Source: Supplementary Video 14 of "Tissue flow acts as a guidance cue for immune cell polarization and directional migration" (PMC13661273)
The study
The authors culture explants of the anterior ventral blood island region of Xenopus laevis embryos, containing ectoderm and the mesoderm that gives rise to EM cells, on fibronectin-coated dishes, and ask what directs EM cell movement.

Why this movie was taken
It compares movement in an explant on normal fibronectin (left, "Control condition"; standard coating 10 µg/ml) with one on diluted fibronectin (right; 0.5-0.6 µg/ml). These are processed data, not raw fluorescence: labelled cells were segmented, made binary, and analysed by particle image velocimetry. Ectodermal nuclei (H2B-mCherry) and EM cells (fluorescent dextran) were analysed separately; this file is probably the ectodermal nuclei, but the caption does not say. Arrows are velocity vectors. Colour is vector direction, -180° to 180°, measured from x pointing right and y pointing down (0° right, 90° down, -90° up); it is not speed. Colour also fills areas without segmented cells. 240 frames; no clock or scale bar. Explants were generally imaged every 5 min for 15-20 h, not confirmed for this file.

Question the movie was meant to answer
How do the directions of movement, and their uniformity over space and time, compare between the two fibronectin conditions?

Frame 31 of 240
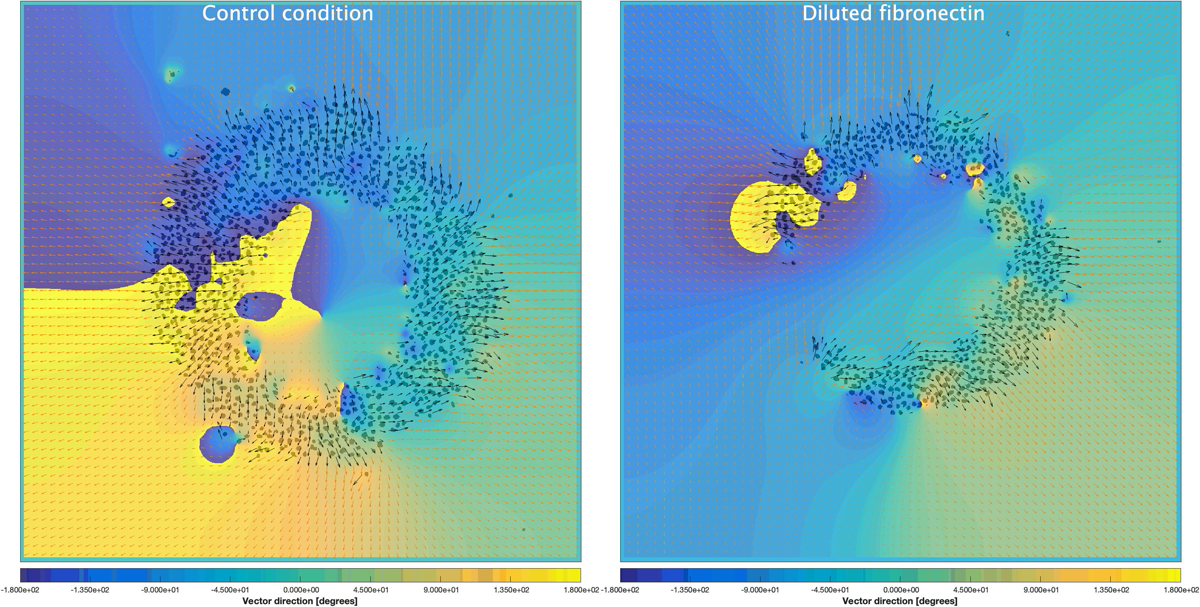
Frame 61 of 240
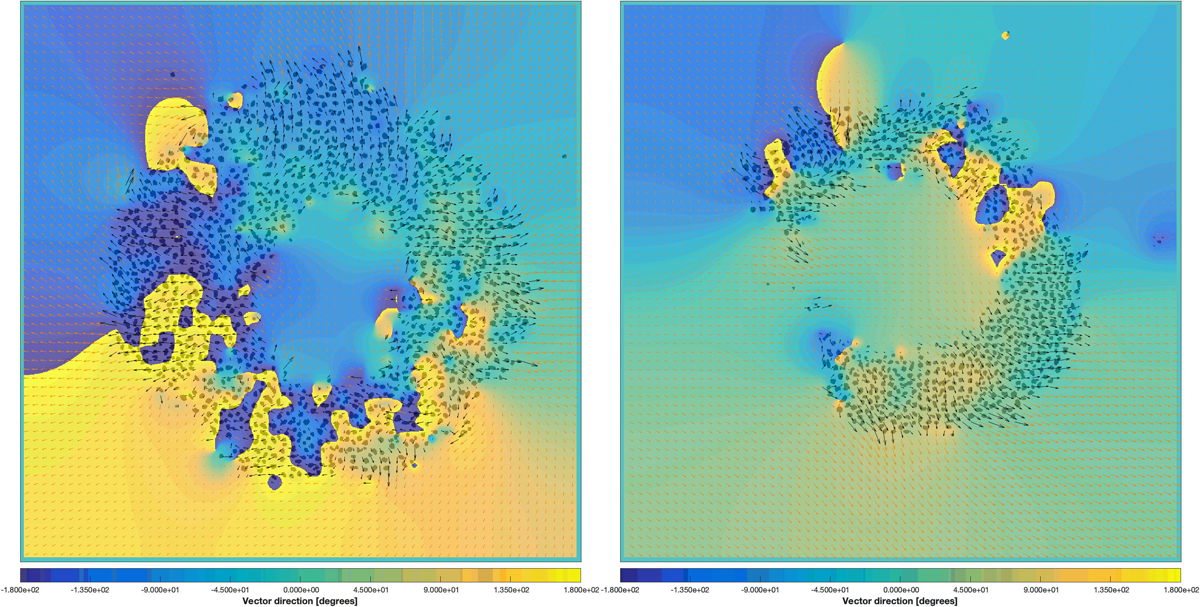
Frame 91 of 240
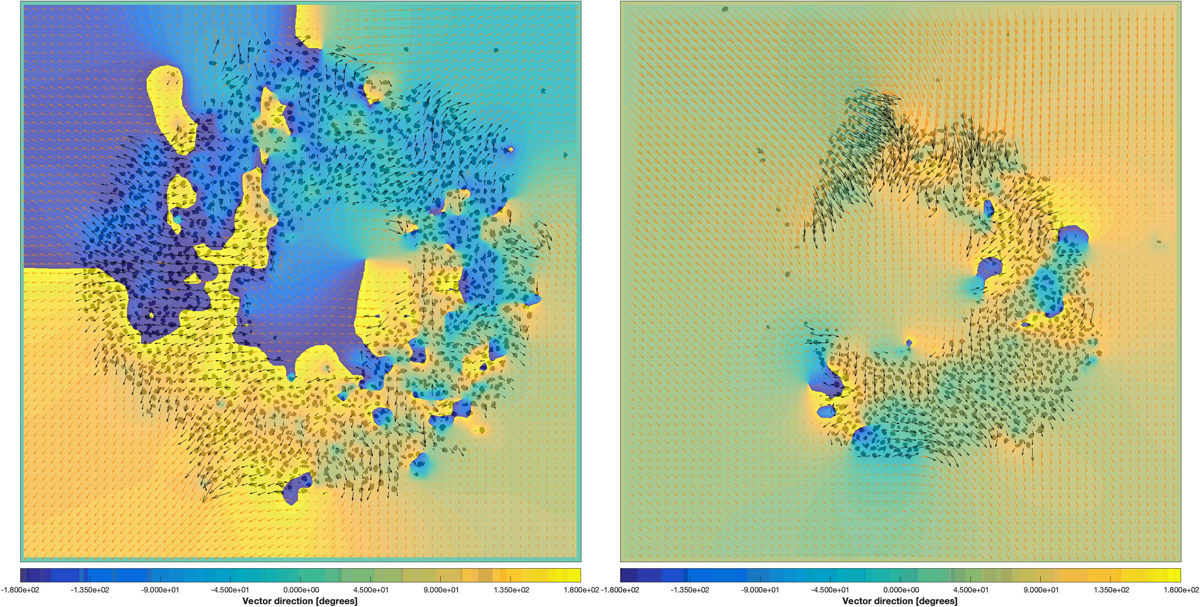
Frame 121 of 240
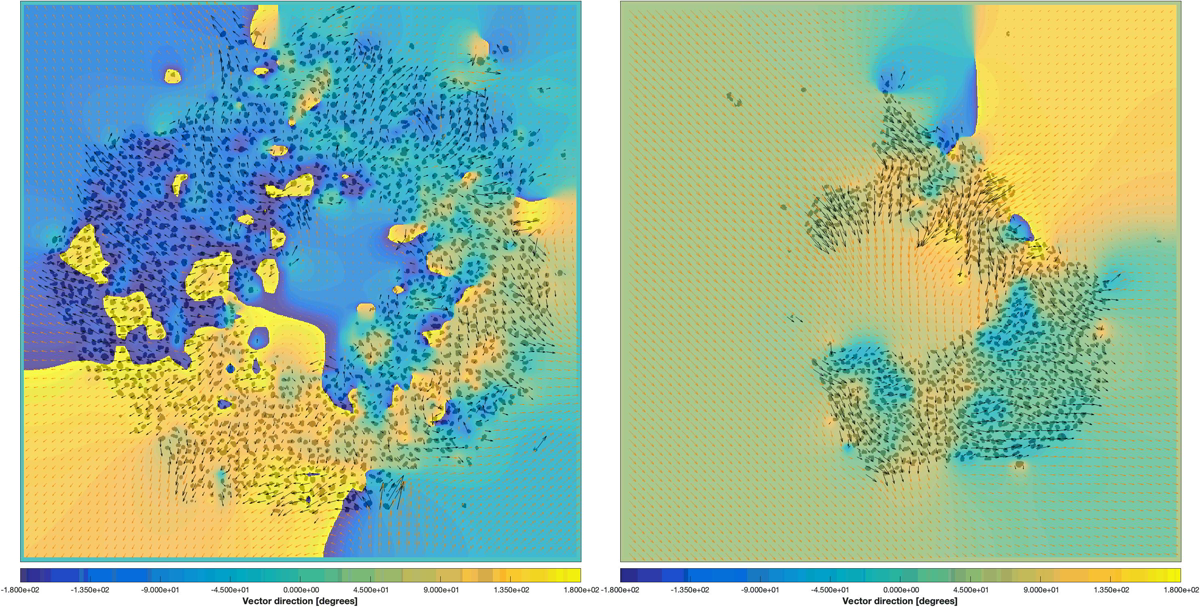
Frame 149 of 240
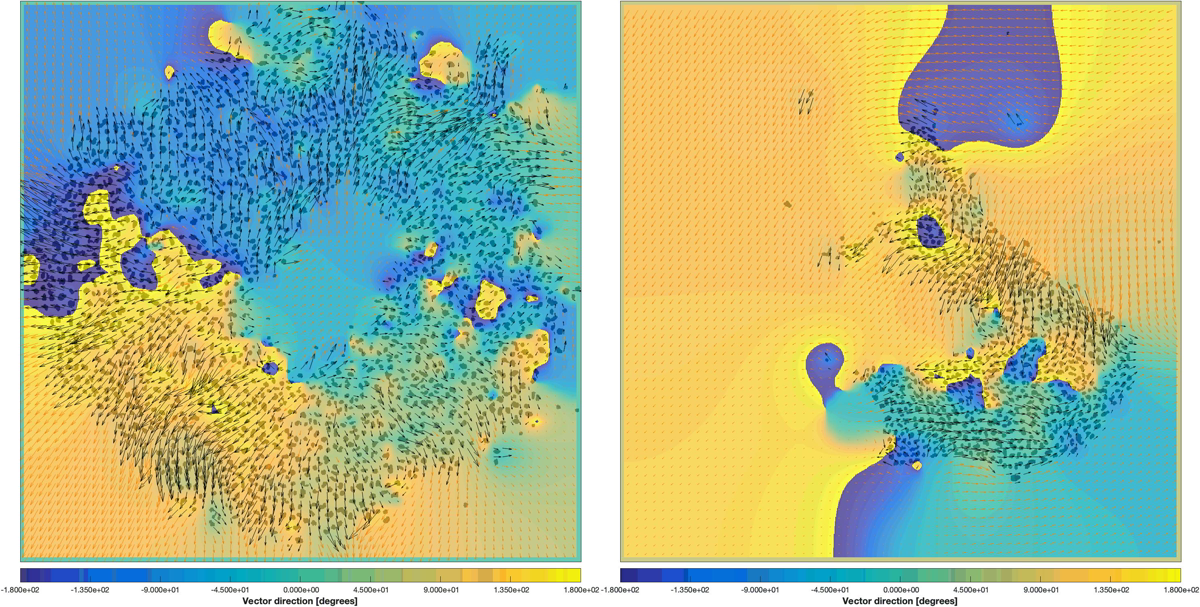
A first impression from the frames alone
Spreading turns into retraction, and the reversal travels along the arc from a free end. Seen: the explant first spreads. From about frame 62 the upper arc's free end turns inward while the middle of that arc and the lower arc still move mostly outward (frames 62-69). Inward motion then occupies progressively more of the arc (76, 82), almost all of it by about frame 84. Established: spreading of adherent tissues depends on a balance between edge traction and contractile tension. Inference: the gap present from the start acts as a nucleation site, and loss of hold passes from neighbour to neighbour like a dewetting or peeling front. Uniformly weak adhesion would more simply predict slow spreading or retreat on all sides at once.

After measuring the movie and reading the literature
Weakly held tissue retracts from one side
In one frog tissue explant on a thin adhesive coating, lasting pull-back began at one corner and took over the upper side in uneven steps within about 30 frames, while most of the lower side kept spreading.

What cannot be said comes first. The cause is untested: raw images, focus, traction and replicates of this explant were not available, and no figure of the paper could be opened. The claim rests on one explant; a second diluted explant did not retract lastingly.

A sheet of embryonic skin on fibronectin spreads if its edge cells pull outward harder than the sheet contracts. The first reader saw a sheet on diluted fibronectin begin to retract at a free end, and proposed that loss of hold travels along the arc like a peeling front.

The retraction is real. The direction map read at each nucleus and my own nuclear displacements agree to about 14 degrees in the window used, though not at frame 41. All 15 upper sectors turn inward for good: the free end at frame 60, 30 degrees further on at 76, the upper right mostly at 87-90. The lower arc from 15 to 65 degrees keeps spreading, slowing from 0.96 to 0.65 px/frame. A fixed speck excludes stage motion. The control keeps spreading.

The travelling front is only partly there. Onset ranks with distance from the free end (0.84-0.88), but in steps: the stretch from -115 to -55 degrees reverses within about six frames, with no order from -115 to -65. The same top region had moved inward in bouts before the free end turned, in 47% of sector-frames, and the free end itself stops retracting by frames 92-100. So it was first to retract in a sustained way, not the first place to slip.

Does a gap start it? Of the two arc ends beside the gap, one did; the lower one showed only bouts. In Video 20, a gap in the nuclei filled by about frame 60 and spreading went on, with brief bouts, one beside the gap. There, opaque tissue lies where nuclei are missing, so the 'gap' in Video 14 may not be a cut edge. The counts speak against a general rule.

Translation toward the lower right could mimic a growing inward zone; the lower arc's slowing argues against it as sole cause, but I did not fit it.

The paper says low fibronectin causes frequent retractions and slippages, calls these dewetting experiments, and uses this movie for directional disorder. Related theory predicts one edge advancing while the other dewets. The best reading is ordinary, lopsided dewetting; only the stepwise onset order in one explant is left as new.

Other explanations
1. A gap nucleates the retraction and a front passes from neighbour to neighbour. For: one free end is 16-20 frames ahead of most of the arc, with overall rank order. Against: only 1 of 2 ends beside the gap started it; -115 to -65 reversed without order; the mid-arc slipped earlier; the Video 20 gap filled. About 10%.

2. Translation or pull of the whole explant to the lower right, which alone would make an inward sector grow from the upper left. For: by frame 91 most vectors point down-right. Against: the lower arc slows (0.96 to 0.65 px/frame) instead of speeding up; the speck is fixed. I did not fit a translation-plus-expansion model, so a partial contribution stays open. About 9%.

3. Curling or lifting out of focus. For: gap and hole are only absence of segmented nuclei, and in Video 20 opaque tissue lies where nuclei are missing. Against: visible nuclei move inward, mostly 0.5-3 px/frame; curling could also do that. Needs raw images. About 10%.

4. Colour-fill artefact. Against: nuclei-only flow agrees in the window used. About 1%.

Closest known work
Nearest: PMC13661273 (source, opened in part): same tissue and coating; reports retraction, slippage and dewetting. PMC8786814 (opened in part): theory in which unequal hold lets one edge wet while the other dewets, and which cites a reported wetting-dewetting transition; differs in using an imposed stiffness gradient, one dimension, no spread along an edge. Left as new: only the order of onsets along the edge in one explant.

PMC12442610 (opened in part): active wetting of tumour spheroids; nothing on retraction order in the passages returned. PMC11285874 and PMC11908352: not opened, abstract openings only. Original epithelial dewetting papers were not found in searches 28, 33 and 36; remembered content is only a lead, so novelty against them is untested.

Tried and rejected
A steady front speed: onset slope about 0.2 frame/deg averages unequal steps, so no speed is claimed. Nuclear outer radius was noisy in the upper arc from residual arrow marks; flow was used instead. Stage drift, repeated frames and colour-fill artefact were tested and rejected. Video 15 has too few cells; Video 13's diluted explant was viewed, not measured. A first Video 20 run returned no numbers and was redone faster. Not run: translation-plus-expansion fit; retraction in more explants.

